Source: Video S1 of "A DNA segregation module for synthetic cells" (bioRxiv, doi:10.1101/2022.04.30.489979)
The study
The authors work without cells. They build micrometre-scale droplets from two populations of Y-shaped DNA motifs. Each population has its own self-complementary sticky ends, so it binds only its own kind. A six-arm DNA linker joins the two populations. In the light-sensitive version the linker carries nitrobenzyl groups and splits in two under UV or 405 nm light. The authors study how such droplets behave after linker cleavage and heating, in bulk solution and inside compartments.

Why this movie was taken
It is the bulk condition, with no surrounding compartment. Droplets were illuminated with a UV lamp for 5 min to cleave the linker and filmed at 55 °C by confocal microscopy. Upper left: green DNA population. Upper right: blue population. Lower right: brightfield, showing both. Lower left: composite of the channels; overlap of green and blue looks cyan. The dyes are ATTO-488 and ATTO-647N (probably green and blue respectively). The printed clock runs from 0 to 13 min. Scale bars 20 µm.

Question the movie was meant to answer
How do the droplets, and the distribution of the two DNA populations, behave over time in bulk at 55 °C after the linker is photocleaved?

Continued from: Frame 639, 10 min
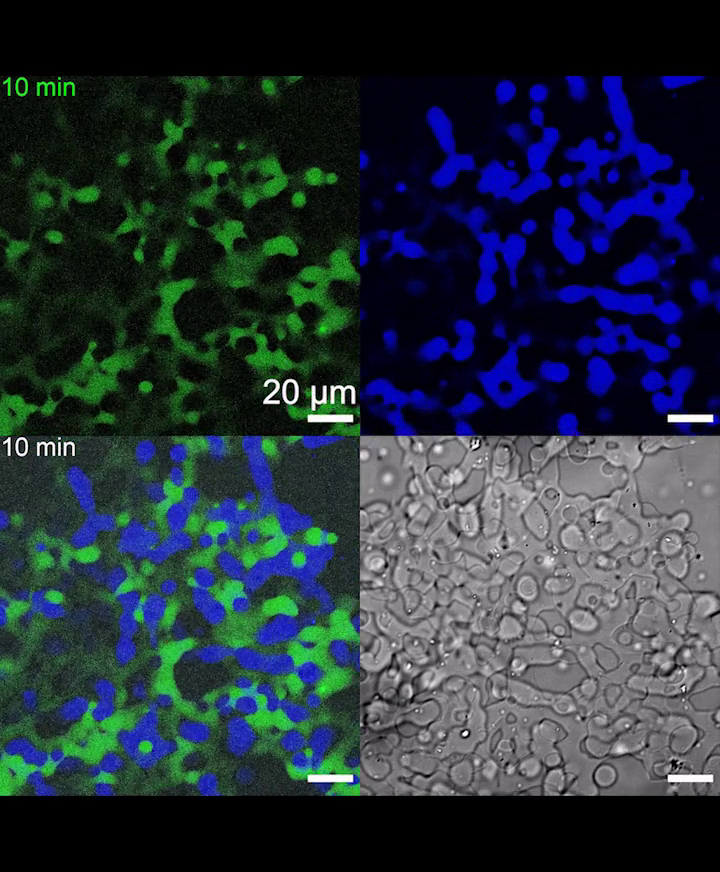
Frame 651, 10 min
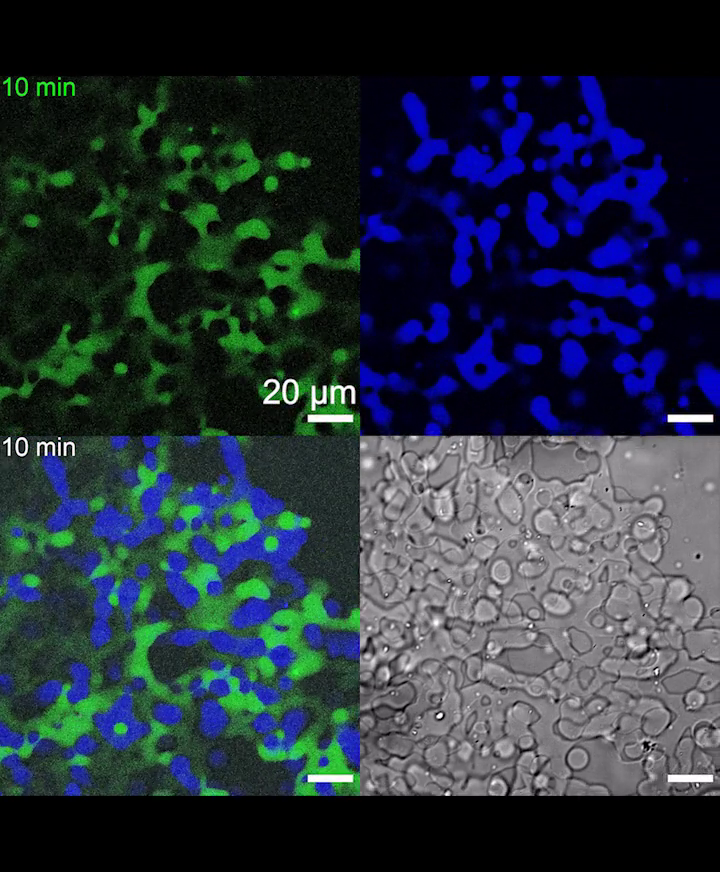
The demixed network still shows no clear fusion, rupture or remixing. It moves about another 13 µm in 12 s, and the thin ATTO-647N tail, the star-shaped body and both ATTO-488 inclusions nearly keep their form. The movement is not rigid: brightfield spacings between neighbouring bodies keep closing by about 1%. A uniform stage shift would not do that, so the layer is probably still drawing together, too gently to change individual shapes much in so short a time.

A round body below the star, about 9 µm across and sharp in brightfield, lines up with only a blurred, dim ATTO-647N signal and moves with the network. It is probably an ATTO-647N domain above or below the optical section. This adds support for a layer with depth, where dim areas need not lack DNA.

The motion also reveals more of the far border, where ATTO-488 and ATTO-647N arms reach farther outward together beside a solution-filled opening. The separated liquids therefore still adhere there.

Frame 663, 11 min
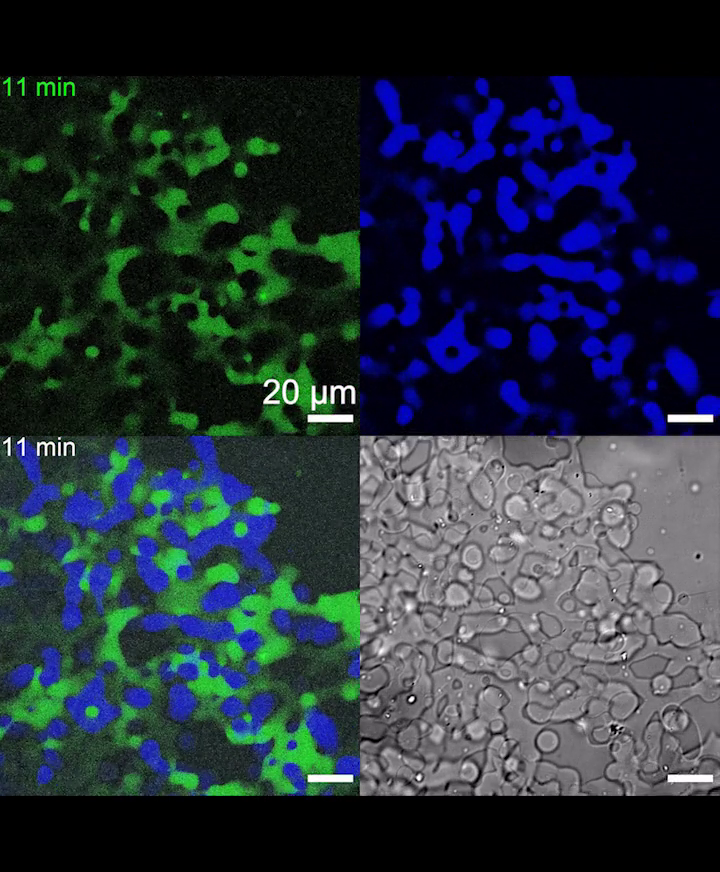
The demixed network again shows no clear fusion, rupture or remixing as it moves roughly 14 µm in 12 s and draws together by another 1% or so. The long ATTO-647N strand beside the large opening is about 55 µm long, with bulges and a waist only about 4 µm wide. A free liquid thread of that length would be expected to bead and pinch off, yet the waist does not narrow; if anything the strand shortens by about 1 µm. That fits slow pulling-in of its ends better than break-up, though the interval is short. The adjoining ATTO-488 liquid or contact with the chamber floor could help keep it whole.

The motion also brings in more of the far border, where a broad ATTO-488 arm curves around two ATTO-647N bodies. Farther along, an ATTO-488 mass has dark holes, some filled by ATTO-647N. Here ATTO-488 is the enclosing phase, the reverse of the star-shaped body, whose ATTO-488 inclusion persists, so which liquid surrounds the other still varies locally.

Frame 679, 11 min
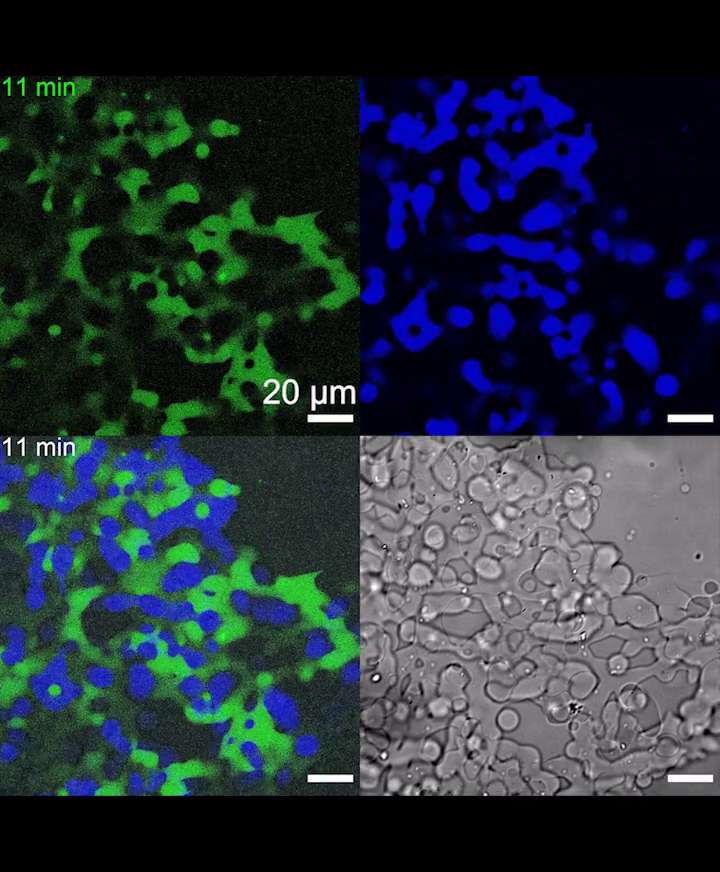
The demixed network shows no clear fusion, rupture or remixing as it moves roughly 19 µm in 16 s, still drawing together by 1–2%. The long ATTO-647N strand keeps its waist. The star-shaped body keeps its ATTO-488 inclusion but has been rounding: since it came fully into view less than a minute ago, its arms have blunted, and it now fills about 85% of its convex outline, up from about 70–75%. Interfacial tension is the likeliest cause, so these bodies do relax once followed long enough, although depth could exaggerate the change.

The motion reveals that the ATTO-488 arm at the far border belongs to a long arch. ATTO-647N bodies lie along its inner side and inside the loop, some dim and probably out of focus. The arch's outer edge is concave between pointed corners, a shape a free liquid droplet would round off. Something is probably holding those corners under tension: thin threads, adhering ATTO-647N domains at another depth, or the chamber floor. Fine lines reach into solution near there in brightfield, which fits threads but does not prove them.

By contrast, a newly visible ATTO-647N droplet, about 10 µm across and beside the ATTO-488 mass, is nearly circular. This suggests that attachments, as well as slow flow, help keep the network's uneven shapes.

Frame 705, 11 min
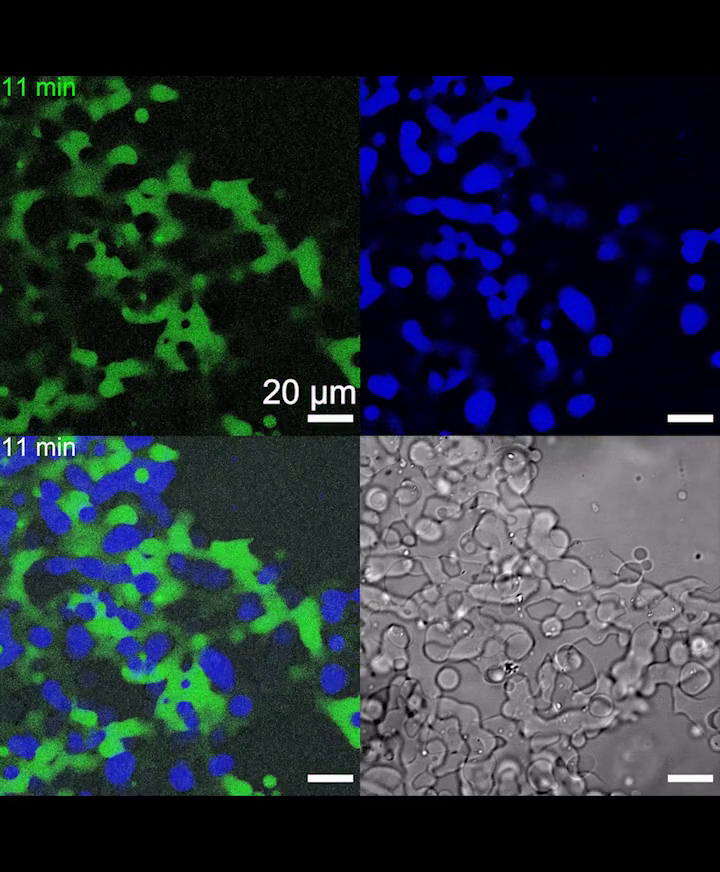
The demixed network again shows no clear fusion, rupture or remixing as it moves roughly 32 µm in 26 s. It keeps contracting, with brightfield spacings closing by about 2–3%. The long ATTO-647N strand keeps its waist but is now about 52 µm long, down from about 57 µm half a minute or so earlier, while the ATTO-488 arch keeps its pointed outer corners. The nearly circular ATTO-647N droplet stays round, close to the shape that minimises its surface area.

The motion shows that the arch does not end at the far border. A narrow ATTO-488 neck joins it to another wedge-shaped ATTO-488 body, with an ATTO-647N body against its far side. This supports the earlier idea that attachments hold the network's angular shapes: tension pulling along both sides of a neck would keep the junction pointed. It does not explain the arch's outer corners, where no ATTO-488 continuation is visible.

Near this border, ATTO-647N forms mostly separate rounded bodies, so ATTO-488 probably provides much of the local connection.

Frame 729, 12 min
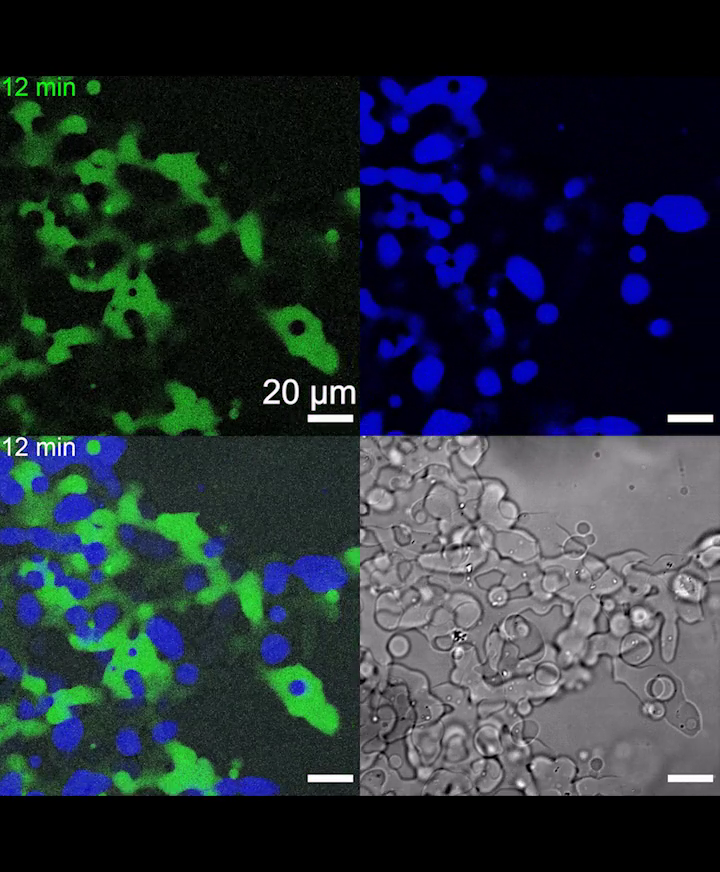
The demixed network still shows no clear fusion, rupture or remixing as it moves about another 27 µm in 24 s, contracting by a further 2–3%. The most informative structure this uncovers is an ATTO-488 body about 40 µm long, reaching into solution with a single round ATTO-647N droplet, about 8 µm across, enclosed by it in this section. The inclusion stays round, probably because ATTO-488 liquid pulls on it evenly from all sides, while its host stays stretched and angular. The host's inner corner fades in ATTO-488, yet brightfield shows its tapering outline continuing to the network. This strengthens the case that attachments outside the optical section hold corners pointed.

The ATTO-647N body beyond the wedge proves to be two lobes, about 38 µm long together, joined by a neck only about 4 µm wide. That qualifies my last note: ATTO-647N also forms connected bodies at this border. The body has only just come fully into view, so the neck could still be merging or pinching off; this interval does not show which.

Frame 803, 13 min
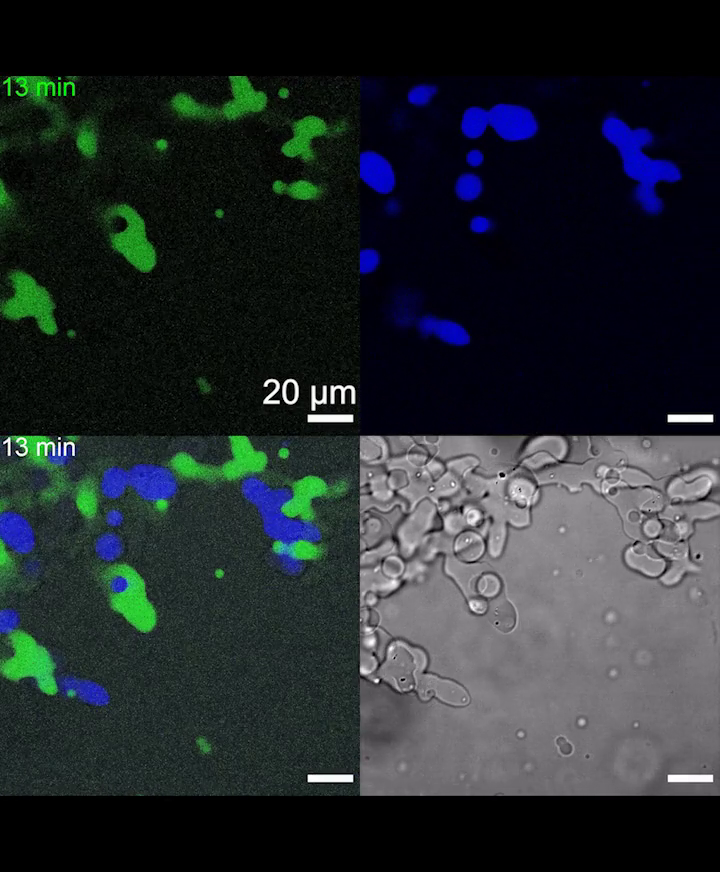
The network's border is visibly retracting and rounding while the two DNA liquids stay demixed. The network moves about 85 µm in roughly 75 s, while free droplets beyond it mostly move far less, so it is being drawn through the solution rather than carried along with it. Its brightfield spacings close by roughly 5–10%. The two-lobed ATTO-647N body shows what tension does locally: its neck thickens from about 4 to 6 µm and its length falls from about 39 to 34 µm, so the lobes are merging rather than pinching apart. The ATTO-488 host shortens from about 37 to 32 µm, and its inclusion comes to lie nearer one side. Brightfield shows the host's tip and its neighbouring fingers shortening too, so a focus change cannot explain it all. The host's inner end does fade around the inclusion while its tapered brightfield outline persists, so a focus change probably explains that better than escape.

Beyond an ATTO-488 bridge, a branched ATTO-647N body comes into view with ATTO-488 lobes against its far side. A small ATTO-488 droplet and a dim ATTO-488 pair lie apart in solution, without detectable ATTO-647N. At 13 min, then, the populations are well separated but mostly still adhering, and relaxation is continuing.

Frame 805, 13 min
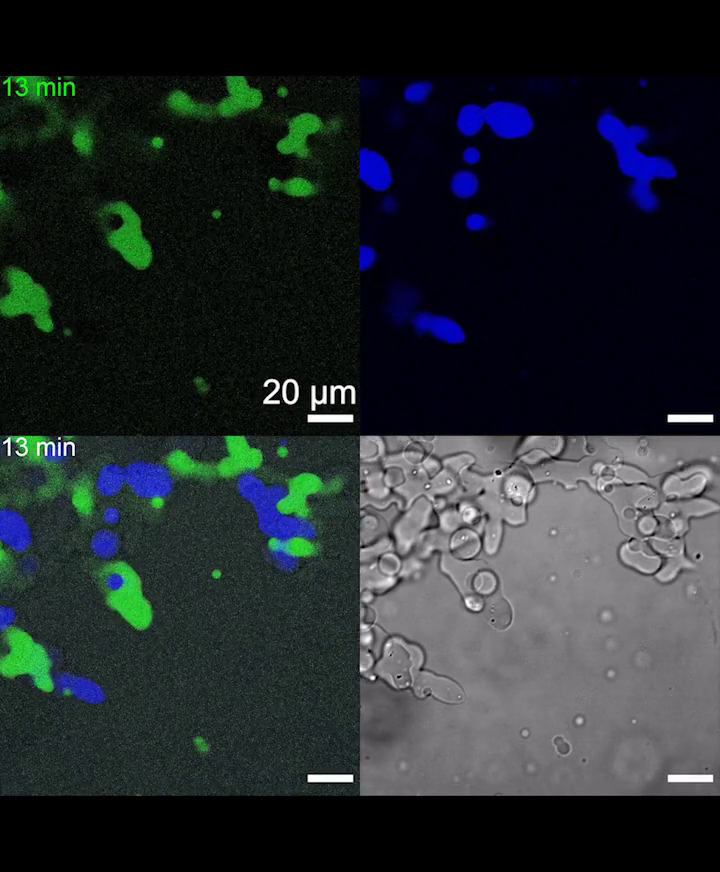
Only about 2 s pass, so the demixed network shows no clear fusion, rupture or remixing. It moves about 2 µm, which is the same speed as before, roughly 1 µm per second, so the retraction has not stopped. The two-lobed ATTO-647N body and the ATTO-488 host look essentially unchanged, as expected over so short a time.

Free droplets beyond the border move independently of the network: in brightfield, several shift relative to it, some in different directions. Brownian motion and weak solution flow are likely causes, whereas the network's connections make it move together. The free ATTO-488 pair keeps its waist without a visible support, but this interval is too short to test fusion.

A small two-dye overlap persists where ATTO-488 crosses the branched ATTO-647N body, probably from stacking in depth rather than remixing. The movie thus ends with two separate DNA liquids, mostly adhering and not fully rounded, beside a few free droplets.

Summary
The system is two DNA liquids. Y-motifs of each population pair only with their own kind, and the six-arm linker makes mixing favourable. Cutting the linker should remove that cross-link, while 55 °C probably lets sticky ends swap partners. At 0 min, droplets about 4–6 µm across carry both populations without clear domains. Within seconds they run together, and by 1 min ATTO-488 rings and ATTO-647N spots separate over a few micrometres. From 3 to 8 min, like domains merge into a connected two-liquid network with solution-filled gaps. ATTO-647N bodies widen from about 3 to 7 µm at a roughly steady 0.8 µm per minute, as expected for flow driven by interfacial tension in interlocked liquids (PMC7875975). From about 9 min the network also contracts as it moves, by about 1% every 12 s. At 13 min, the populations are well separated but mostly still touching, and border bodies are shortening and merging beside a few free droplets.

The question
In bulk, mixed droplets demix into two DNA liquids, which coarsen into an adhering, irregular network rather than separate, round droplets. The movie answers this clearly for the populations' distribution: overlap at 0 min, early domains at 1 min, and complementary territories at 6, 10 and 13 min. The paper's movie of droplets confined in water-in-oil compartments, at the same temperature and after UV-lamp illumination of the same length, demixes more slowly, with much overlap left at 8 min. How far bulk coarsening goes is only partly answered: from about 9 min, different regions and depths come into view, and many shapes remain unrelaxed. The cause is also only partly tested. Demixing fits linker cleavage, but the frames show neither the cleavage nor an unilluminated control at 55 °C, so heat alone is not excluded.

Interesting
1. The separated liquids keep adhering (6–13 min). Partial wetting could explain this, or surviving linkers could bridge the interface. I am confident of the contact and unsure of the cause. Varying the UV dose, measuring cleavage on gels and imaging labelled linker would separate these.

2. The network draws itself in (9–13 min). Its spacings close, and near the end it moves about 70 µm in a minute while a free droplet pair moves about 12 µm. A star-shaped body rounds, and a two-lobed body's neck thickens from about 4 to 6 µm. Interfacial tension in a connected network is the likeliest cause; flow, or attachment to glass elsewhere, could contribute. I am confident of the contraction and moderately confident of the cause. Wider fields, z-stacks, tracer beads and differently coated glass would test it.

3. Either liquid can enclose the other: ATTO-488 sits inside ATTO-647N at 11 min, and the reverse holds at 13 min. Merging history, rather than wetting preference alone, may set the nesting. Confidence is moderate for enclosure in this section and low for complete sealing. Z-stacks, contact angles, tracked mergers and swapped dyes would help.

